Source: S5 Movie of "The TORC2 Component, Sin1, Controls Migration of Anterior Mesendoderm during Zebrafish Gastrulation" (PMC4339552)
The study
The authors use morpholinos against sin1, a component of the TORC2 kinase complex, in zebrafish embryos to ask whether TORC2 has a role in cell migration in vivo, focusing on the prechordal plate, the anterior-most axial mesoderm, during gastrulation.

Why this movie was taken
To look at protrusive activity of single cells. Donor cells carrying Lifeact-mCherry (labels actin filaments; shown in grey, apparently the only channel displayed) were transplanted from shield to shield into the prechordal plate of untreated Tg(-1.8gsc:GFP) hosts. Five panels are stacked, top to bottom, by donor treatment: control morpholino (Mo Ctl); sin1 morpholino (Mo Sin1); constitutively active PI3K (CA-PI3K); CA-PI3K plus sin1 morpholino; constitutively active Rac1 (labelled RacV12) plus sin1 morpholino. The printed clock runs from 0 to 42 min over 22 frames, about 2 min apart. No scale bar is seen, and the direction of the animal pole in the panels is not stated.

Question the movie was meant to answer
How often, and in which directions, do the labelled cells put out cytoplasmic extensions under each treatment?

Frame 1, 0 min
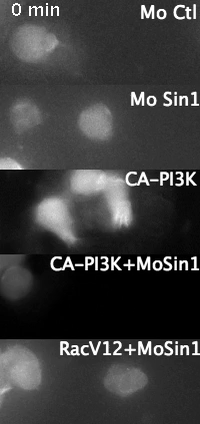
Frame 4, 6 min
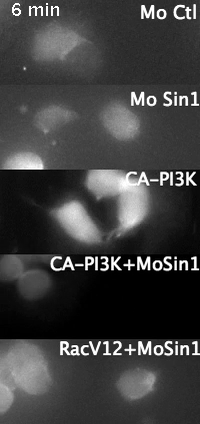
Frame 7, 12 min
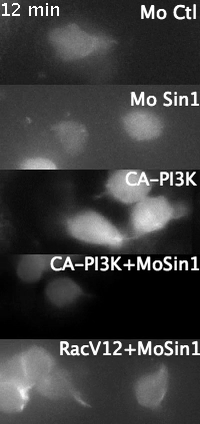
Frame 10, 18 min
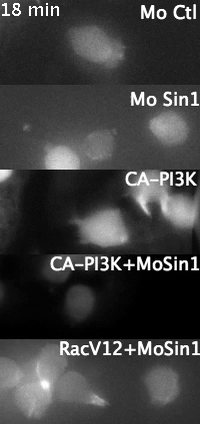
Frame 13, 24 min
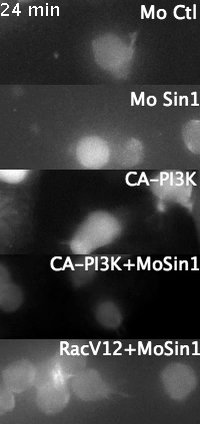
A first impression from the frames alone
Two CA-PI3K cells meet tip to tip, then both withdraw and protrude on other sides, resembling contact inhibition of locomotion. Seen: fine processes from both cells converge at 6-8 min, and a very dense actin focus forms at the meeting end of one cell at 10 min. The neighbour has then withdrawn its process and shows a broad lobe on its far side by 12 min. A thin strand links the pair at 12 min and is lost by about 16 min. The first cell rounds, then grows spikes (18 min) and a thick arm (20-24 min) on the side away from the former contact. Known: contact inhibition involves collision, contact actin, retraction and a new front away from contact. Inference: the odd protrusion directions under CA-PI3K may partly be responses to donor contacts, not cell-intrinsic disorientation. The first cell's delay of about 6-8 min is long, so one event could be coincidence.

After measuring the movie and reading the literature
Touching PI3K-activated cells part; repulsion not shown
In one zebrafish embryo, two transplanted cells with over-active PI3K touch by thin processes for about six minutes and then separate and protrude on other sides, but this single event cannot tell a response to touch from the restless, many-sided protrusions such cells are already known to make.

First, what is missing. The claim needs many collisions aligned to first contact, isolated CA-PI3K donors as a base rate, depth, and labelled host cells. None is available: there is 1 clear event with 2 cells, and 0 of 4 other movies show donor protrusions. The one before/after test that could be run did not support a new rear side in the first cell: rear ridges in 3 of 7 frames up to 12 min, 4 of 6 at 14-24 min, p = 0.59.

The cells are leading mesoderm of the fish gastrula, made over-protrusive by active PI3K. The encounter itself is real. Processes bridge the gap from 6 to 12 min, at 68-120 grey levels against about 40 beside it, and the bridge fades to background by 16 min. A dense, partly saturated actin focus sits at the first cell's tip at 10 min.

The two cells differ. The neighbour gives the better case: its process towards the first cell shortens from 32 to 19.5 px between 6 and 14 min, and a lobe appears on its right at 12 min while the bridge is still there. It then moves faster. But its body was already moving right before contact, so this may be a cell resuming its path. The first cell stalls, slips back and grows a thick rear arm at 20-24 min, yet it had a rear process before and during contact, and at 26-38 min it protrudes to the right again. Dense foci also occur away from this contact, one of them small and cut by the crop.

Chance is a strong rival. The paper reports 0.47 extensions per minute in randomised directions. About a third of plotted angles exceed 90 degrees (by eye), so one is likely in any 8 minutes (inference). Zebrafish mesendoderm also pauses and reorients without mesendoderm neighbours (PMC5010735).

The paper reports the randomised protrusions (Fig 4) but, in the passages and figures seen, no collisions. Contact inhibition is known in Xenopus gastrula mesendoderm (PMC7567069), so the new part, if true, is the setting: zebrafish prechordal plate under active PI3K.

Conclusion: seen are contact, parting and later protrusions on other sides. Untested is whether touch caused them. I favour known randomised protrusion (about 60%) over contact inhibition (about 30%), and claim nothing beyond these two cells.

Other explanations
1) Contact inhibition of locomotion, in one or both cells (about 30%). For: contact, focus, loss of contact-side process, new front elsewhere and parting, in that order, in the neighbour; slower version in the first cell. Against: n = 1 event; the neighbour's body never reversed; the first cell's rear process pre-exists, with a delay of 6-8 min; host cells unlabelled.
2) Intrinsic run-and-tumble: zebrafish mesendoderm progenitors pause and reorient even in hosts lacking mesendoderm neighbours (PMC5010735). Overlaps with the best explanation. The visibly lone MoCtl cell also swings its protrusions, rarely to the rear.
3) Processes crossing at different depths: not excluded; single view, out-of-focus halo, no z-stack. At 8 min the first cell's main process runs past the neighbour's tip to the crop.
4) A cell below the crop: the 8-10 min process and the 22 min arm both reach the bottom border; untestable.
5) Artefact (about 3%): no repeated frames (frame-to-frame difference 10.6-21.7). Saturation makes the 10 min focus a lower bound. The dark strip at the right edge cuts off the neighbour from about 14 min. Neither makes the bridge.

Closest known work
Nearest: PMC7567069 (passages opened): single Xenopus gastrula mesendoderm cells change direction after collision and lamellipodia retract on contact; Cadherin3 and Rac1 involved. Same: gastrula mesendoderm, collision sequence. Differs: frog, cultured on a coated surface, many collisions measured, no PI3K activation. Left as new if true: the same in zebrafish prechordal plate in the embryo under CA-PI3K.
PMC4552721 (passages opened): in neural crest, new protrusions away from the contact are linked to junction breakdown, and E-cadherin suppresses contact inhibition. Similar order in the neighbour at 12 min; cell type differs.
PMC5010735 (passages opened): zebrafish mesendoderm run-and-tumble without mesendoderm neighbours; no CA-PI3K, collisions not the subject of the passages read.
PMC4761371 (review) and PMC6365057: passages opened, background only. Dumortier 2012 (contact-transmitted directionality, by its title) was not found in the search and not opened.
PMC4339552 (source): randomised CA-PI3K protrusions.

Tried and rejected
A fixed-window ridge score did not separate the strand from background specks in most frames; replaced by bottleneck-path intensity. Neighbour watershed tracking failed after 10 min because of the upper donor and label; replaced by row-band edges and ray lengths. An earlier reading that the neighbour's lobe was simply its existing front was dropped: before 12 min it had no front at 0 deg. Background phase correlation gave near-zero shifts, dominated by haze and borders, so drift is uncorrected and speeds are in image coordinates. The angular map of the control missed spikes visible by eye; used only qualitatively. RacV12+MoSin1 donors keep bright actin where they touch for about 10 min and stay together; not scored.

